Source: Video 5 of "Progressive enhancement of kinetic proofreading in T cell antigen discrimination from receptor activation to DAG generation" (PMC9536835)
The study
The authors use a light-controlled receptor-ligand pair to ask where in the signalling cascade T cells measure how long a ligand stays bound. Jurkat T cells expressing a synthetic receptor (zdk-CAR) sit on a supported lipid bilayer carrying its ligand, LOV2, and ICAM-1, which holds the cells down independently of light. LOV2 binds the receptor in the dark; blue light is used to interrupt binding.

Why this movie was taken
It is an example cell from the signal-termination experiments. Left panel, fluorescently labelled LOV2; right panel, the same cell's Zap70-Halo biosensor (Zap70 is a kinase recruited to the activated receptor). The cell was activated for 3 min beforehand; strong blue light is on from the first frame. Magenta circles are clusters followed by tracking software (TrackMate); only tracks that began before illumination are shown. Images every 3 s, clock MM:SS, 00:00 to 02:00. Scale bar 5 µm.

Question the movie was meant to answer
How do the LOV2 and Zap70 signals behave under strong blue light, and how long do the tracked clusters last in each panel?

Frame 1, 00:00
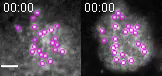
The Jurkat cell is spread on a bilayer it treats as an antigen-presenting surface: ICAM-1 holds it down, while zdk-CAR binds mobile LOV2. In T cells generally, ligand-bound receptors gather into microclusters, Lck phosphorylates their ITAM tails, and Zap70 docks there through its tandem SH2 domains. LOV2 clusters therefore report bound ligand, and Zap70 clusters report receptors that are phosphorylated and signalling. Strong blue light unfolds LOV2's Jα helix and blocks rebinding to zdk. With ligand removed, Zap70 should persist only as long as phosphatases and Zap70's own unbinding allow, so comparing the two decays tests how much memory this early step holds.

At the first illuminated frame the cell is still in its activated state. About 20 tracked clusters are marked in each panel, and many coincide, including those along the upper extension and one flank, so bound ligand and recruited kinase share the same sites. Zap70 also fills the rest of the footprint, probably as unrecruited cytosolic kinase near the membrane. LOV2 is also enriched around the contact centre, where no Zap70 clusters are tracked; this may be older, centrally transported ligand-receptor complexes that signal less. Unbound LOV2 in the bilayer produces the haze beyond the cell.

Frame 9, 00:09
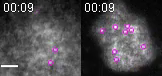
Blue light is breaking the ligand-receptor bonds, and proximal signalling is following within seconds. Tracked LOV2 clusters fall from just over 20 to 14 by 00:03, 5 by 00:06 and 2 by 00:09. The ligand has not yet left the contact: diffuse LOV2 beneath the cell is as bright as at the start, while the bilayer outside brightens by about a tenth. Freed ligand is therefore probably spreading from the clusters through the mobile bilayer, and bleaching alone would not produce this pattern.

Zap70 clusters fade more slowly, from about 25 to 19 at 00:03, 15 at 00:06 and 8 at 00:09, and several outlast LOV2 at matching sites, notably along the upper part of the contact. Purified Zap70 leaves a doubly phosphorylated ITAM with a half-life of about 3 s, which the phosphatase CD45 can shorten (PMC8892339), so a lag of a few seconds fits kinase unbinding and ITAM dephosphorylation. Diffuse Zap70 remains and rises slightly in the previously dimmer centre, consistent with released kinase redistributing. The cell stays spread, as expected if ICAM-1 holds it. Track endings also depend on detection contrast, so they only approximate unbinding.

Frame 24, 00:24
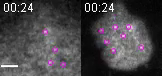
The fast loss of clusters is over, and the freed ligand is now draining from beneath the cell. The excess of LOV2 under the contact over the bilayer outside falls by more than a third between 00:09 and 00:24. Tracked LOV2 clusters only fluctuate between 1 and 4, with no further trend. Circles vanish and return, so the low count at 00:09 did not mean the missing tracks had all ended. One circle toward the flank keeps the place it had at 00:00 in nearly every image, so it is probably residual bound or stuck LOV2; another at 00:21 lies outside the footprint, where no receptor could hold it.

Zap70 clusters drop from 8 at 00:12 to 3 at 00:15, then read 5 to 7, so that recovery is probably detection flicker rather than renewed recruitment. Three sites across the upper contact keep Zap70 in nearly the same places. The one toward the flank is matched by a LOV2 circle at 00:15, and a neighbouring Zap70 cluster is matched at 00:12, so some remaining kinase may still sit over bound ligand; the other two have no tracked partner in this interval. There, ITAMs may be dephosphorylated more slowly. Elsewhere Zap70 becomes more even, consistent with kinase leaving receptors, and the footprint begins to draw in, losing about 7% of its area.

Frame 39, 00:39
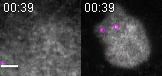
The contact is losing its last organised signalling sites, with ligand clusters almost gone, Zap70's residue thinning and the cell retracting. Tracked LOV2 falls from 4 to 1 at 00:27 and to none at 00:30 and 00:33. The circle at 00:36 lies under the cell's flank, at a place that held both LOV2 and Zap70 clusters at 00:00, so a little ligand may remain there. The one at 00:39 lies well outside the footprint, where no receptor could hold it, so some late LOV2 tracks are probably density fluctuations in the bilayer.

Zap70 holds at 4 to 6 clusters until 00:36, then reads 2. A site toward the centre, marked in the same place from 00:24 to 00:36, drops out. Two of the three longer-lived upper sites stay tracked almost in place, while the third loses its circle but remains a broad bright patch, so tracking may have ended before the kinase fully left. These sites may reflect slow dephosphorylation, undetected bound ligand, or uneven membrane contact gathering unrecruited kinase. Elsewhere Zap70 is nearly even. The cell stays attached, but its footprint loses about 12% of its area in these 15 s, perhaps because actin-driven spreading weakens as receptor signalling stops.

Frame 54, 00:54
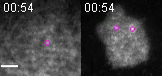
The contact stays close to its unbound, low-signalling baseline, with a few weak sites crossing in and out of detection. Tracked LOV2 reads 3, 2, 2, 2 and then 1, so its absence at 00:30–00:33 was not final. Some of these circles shift between images with little ligand standing out from the bilayer haze, as expected of density fluctuations. One near the cell's flank stays within about half a micrometre of the same place from 00:42 to 00:51, and it lies on a site that held both LOV2 and Zap70 at the start, so a little ligand may still be bound there.

Zap70 reads 3, 2, 1 and 0 at 00:51, then 2 at 00:54. The returning circles mark two of the same upper sites, including the patch that had lost its circle at 00:39, so these sites persist and flicker around threshold; fresh recruitment is less likely. At 00:45 the upper site farther from the flank has a LOV2 circle within about 0.4 µm, as it did at 00:00, so sparse residual binding becomes a real candidate there, although the match lasts one image. The third site, on the side lobe, fades by 00:48, consistent with kinase leaving. The footprint becomes slightly more angular and shrinks by a few per cent more while staying attached.

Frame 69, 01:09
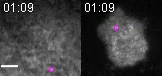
The contact remains disengaged, and the cell shows no sustained return of ligand binding or signalling. LOV2 tracks read 1, 0, 0, 4, 0 and 1. The four at 01:03 all lie under the cell and last one image, and Zap70 shows no general rise in response. Three of them fall where LOV2 clusters were tracked at 00:00, which suggests faint residual ligand crossing detection at old sites, although the software also favours such places by following only old tracks. The 01:09 circle sits just beyond the cell's edge, so receptor is unlikely to hold it.

Zap70 reads 2, 2, 2, 1, 3 and 1. The two upper sites keep recurring in place, and the one nearer the flank remains a distinct patch even when its circle is missing, so the circle's loss does not show that kinase has left. A mark at the far flank at 01:00 lasts one image. A site lower in the contact is marked at 01:03 and 01:06, then lost; the LOV2 circle at 01:03 lies about 1 µm away, too far to make a convincing pair. Slow dephosphorylation, residual ligand and local membrane proximity all remain possible at the upper sites. The footprint loses about a tenth of its area, mostly at its edges and upper extension, while ICAM-1 adhesion presumably keeps the cell down.

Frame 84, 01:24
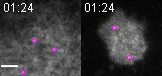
Ligand binding and signalling remain near baseline, though a little ligand may persist at old cluster sites. LOV2 tracks read 1, 2, 1, 3, 5 and 3. One circle toward the flank holds almost exactly the same place from 01:12 to 01:24, the place where a cluster was tracked at 00:00 and through most of the first 24 s. It is too stationary for a bilayer fluctuation and may be a few still-bound or rebinding receptors, or LOV2 stuck in the bilayer. No Zap70 cluster is tracked there, so it recruits no detectable kinase. The five circles at 01:21 all lie under the cell, but only this one and one other continue to 01:24, and Zap70 does not rise generally.

Zap70 reads 1, 1, 1, 1, 2 and 2. The upper site nearer the flank goes unmarked but keeps a visible patch, so kinase has not clearly left it, while its partner is marked except at 01:18, when the only circle is on the lower flank instead. A site near the lower edge is tracked at 01:21–01:24, too briefly to establish renewed recruitment. The cell stays attached but keeps retracting, losing about a further tenth of its footprint as the upper extension shortens.

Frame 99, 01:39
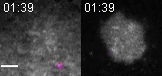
The contact reaches its most complete shutdown of tracked signalling so far, with no Zap70 cluster marked at 01:36 or 01:39 after counts of 2, 1, 1 and 2 from 01:24. The upper site drops out, is marked again in place at 01:33, and keeps a weak bright streak at 01:39, so some kinase may remain there below threshold. Elsewhere Zap70 stays fairly even, as expected of unrecruited kinase.

LOV2 reads 3, 4, 3, 2, 2 and 1. Two spots under the cell present at 01:24 recur in place at 01:33, then go unmarked, and both lie where clusters were tracked at 00:00, so sparse binding or LOV2 stuck in the bilayer remains possible. Near the lower flank, a LOV2 circle at 01:30 and 01:36 lies within about 0.7 µm of a Zap70 site tracked at 01:30–01:33. LOV2 and Zap70 clusters coincided here at 00:00 and each has been marked here since, so a few receptors may still bind ligand and hold kinase at this place; with so faint a signal, that remains a guess. The last LOV2 circle lies outside the footprint, so receptor cannot be holding it.

The cell rounds and its footprint shrinks a little further, to a bit under 60% of its starting area.

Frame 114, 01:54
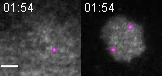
Ligand binding stays close to its unbound floor, but a few fixed spots are hard to dismiss as bilayer fluctuations. LOV2 tracks read 1, 1, 3, 4, 2 and 1, and a circle beneath the cell holds its place from 01:42 to 01:54, the same place marked at 00:00 and repeatedly since. A second, nearer the upper centre, lasts from 01:45 to 01:51, also at an original cluster site. A few bound or rebinding receptors, or LOV2 stuck in the bilayer, could explain both; neither gains a tracked Zap70 partner.

Zap70 reads 0, 0, 0, 1, 0 and 2, so 01:39 was not a final shutdown. The marks fall on the lower flank, where kinase has been tracked several times, and on the flank-side upper site, which has kept a patch while unmarked. Both are therefore better read as persistent weak sites crossing the detection threshold than as renewed signalling.

The upper extension draws in by about another 1 µm and the footprint loses about a tenth of its area in 15 s. The cell stays attached, so ICAM-1 probably holds the remaining contact while protrusion at the edge fails; nothing here reports actin directly.

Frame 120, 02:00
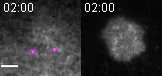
The contact ends the movie with most ligand released, almost no detectable signalling clusters and only half its starting area. Zap70 reads 2, 0 and 0, so the marks at 01:54 were brief, although weak patches remain at both sites and some kinase may persist there below threshold.

LOV2 reads 1, 1 and 2. The stationary spot beneath the cell has now held its place for 18 s, and was marked there in more than half of all images since 00:00, with no Zap70 patch beneath it for most of that time; LOV2 stuck in the bilayer or receptors that no longer signal are the likeliest explanations. The second circle returns to the lower-flank site where LOV2 and Zap70 coincided at the start and have both recurred, so the order of these last marks says little about which drives which.

Across the two minutes, most LOV2 clusters are gone by 00:06 and most Zap70 clusters by 00:09, with a faint, flickering tail after about 00:15. In this cell, Zap70 recruitment therefore outlasts ligand by only seconds at most sites, implying little memory at this early step. The footprint has fallen from about 230 to about 115 µm²: the cell remains attached, consistent with ICAM-1 adhesion, but it has not stayed fully spread.

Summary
The bilayer stands in for an antigen-presenting cell: ICAM-1 anchors the Jurkat cell, while zdk-CAR binds LOV2. In T cells generally, Lck phosphorylates the ITAMs of bound receptors and Zap70 docks there, until phosphatases and its own unbinding release it. At 00:00, just over 20 tracked clusters appear in each panel and about half coincide, so bound ligand and recruited kinase share sites. Blue light then drives LOV2 off the receptor. LOV2 clusters fall to 14, 5 and 2 by 00:03, 00:06 and 00:09. Diffuse LOV2 under the cell drains more slowly, over about half a minute, while the surrounding bilayer brightens slightly, consistent with freed ligand spreading. Zap70 follows: about 25 clusters at 00:00, 15 at 00:06, 8 at 00:09 and 3 at 00:15, then a flickering handful until 00:36. Few marks appear afterwards, and none at 02:00, although weak Zap70 patches persist. The cell stays attached but retracts steadily, and its footprint halves by 02:00.

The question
Both signals lose their clusters rapidly, LOV2 first. Most LOV2 clusters are gone by 00:06 and most Zap70 clusters by 00:09; among sites where the two coincided at the start, Zap70 outlives LOV2 by seconds at about half. The key frames are 00:00–00:15; 00:24–02:00 shows sparse, intermittent tails in both. A lag this short fits the roughly 3 s half-life of Zap70 on doubly phosphorylated ITAMs (PMC8892339). Zap70 recruitment therefore needs nearly continuous binding and holds little memory at most sites.

The movie answers the question clearly in order and approximate timing, but only partly for exact lifetimes: images come every 3 s, circles flicker, and some late LOV2 circles lie outside the cell. One cell without a dark control cannot give a general rate or exclude some bleaching. The example LAT cell in the companion movie loses its LOV2 clusters at the same pace, with none tracked under it by 00:09.

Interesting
1. Retraction. The footprint shrinks from about 230 to 115 µm², its width from about 17 to 12 µm, and the upper extension is lost. Losing receptor signalling may weaken actin-driven spreading despite ICAM-1. The companion LAT cell also halves its contact, and in the paper's Zap70 cycling movie several contacts narrow under blue light and widen again in the dark, so the effect seems largely reversible. Other work with this receptor found that cell area grows with longer binding, on top of slow contraction (PMC6488292). The shrinkage is certain; the cause is not. Test: image actin and a membrane dye with light on cells lacking the receptor, and with light that leaves binding intact.

2. Persistent sites. An upper Zap70 site and one on the lower flank coincided with LOV2 clusters at 00:00, keep weak patches at 02:00, and show LOV2 circles again later (the upper one at 00:45, the flank one repeatedly). Averaged over the late images, faint LOV2 remains at both. Undetected ligand is therefore a stronger candidate than before, alongside slow dephosphorylation or close membrane contact; confidence is moderate to low. Another fixed LOV2 spot shows no late Zap70 and may be stuck ligand. Test: compare an SH2-dead Zap70 and a membrane marker, and image LOV2 after the cell is removed.

3. Central LOV2 enrichment without tracked Zap70 at 00:00. It hardly falls while the clusters vanish, then declines over about half a minute. It may be receptor-bound ligand that signals weakly, or freed ligand slow to diffuse away. The pattern is moderately certain, its meaning less so. Test: image labelled receptor and phospho-ITAM before and after illumination.

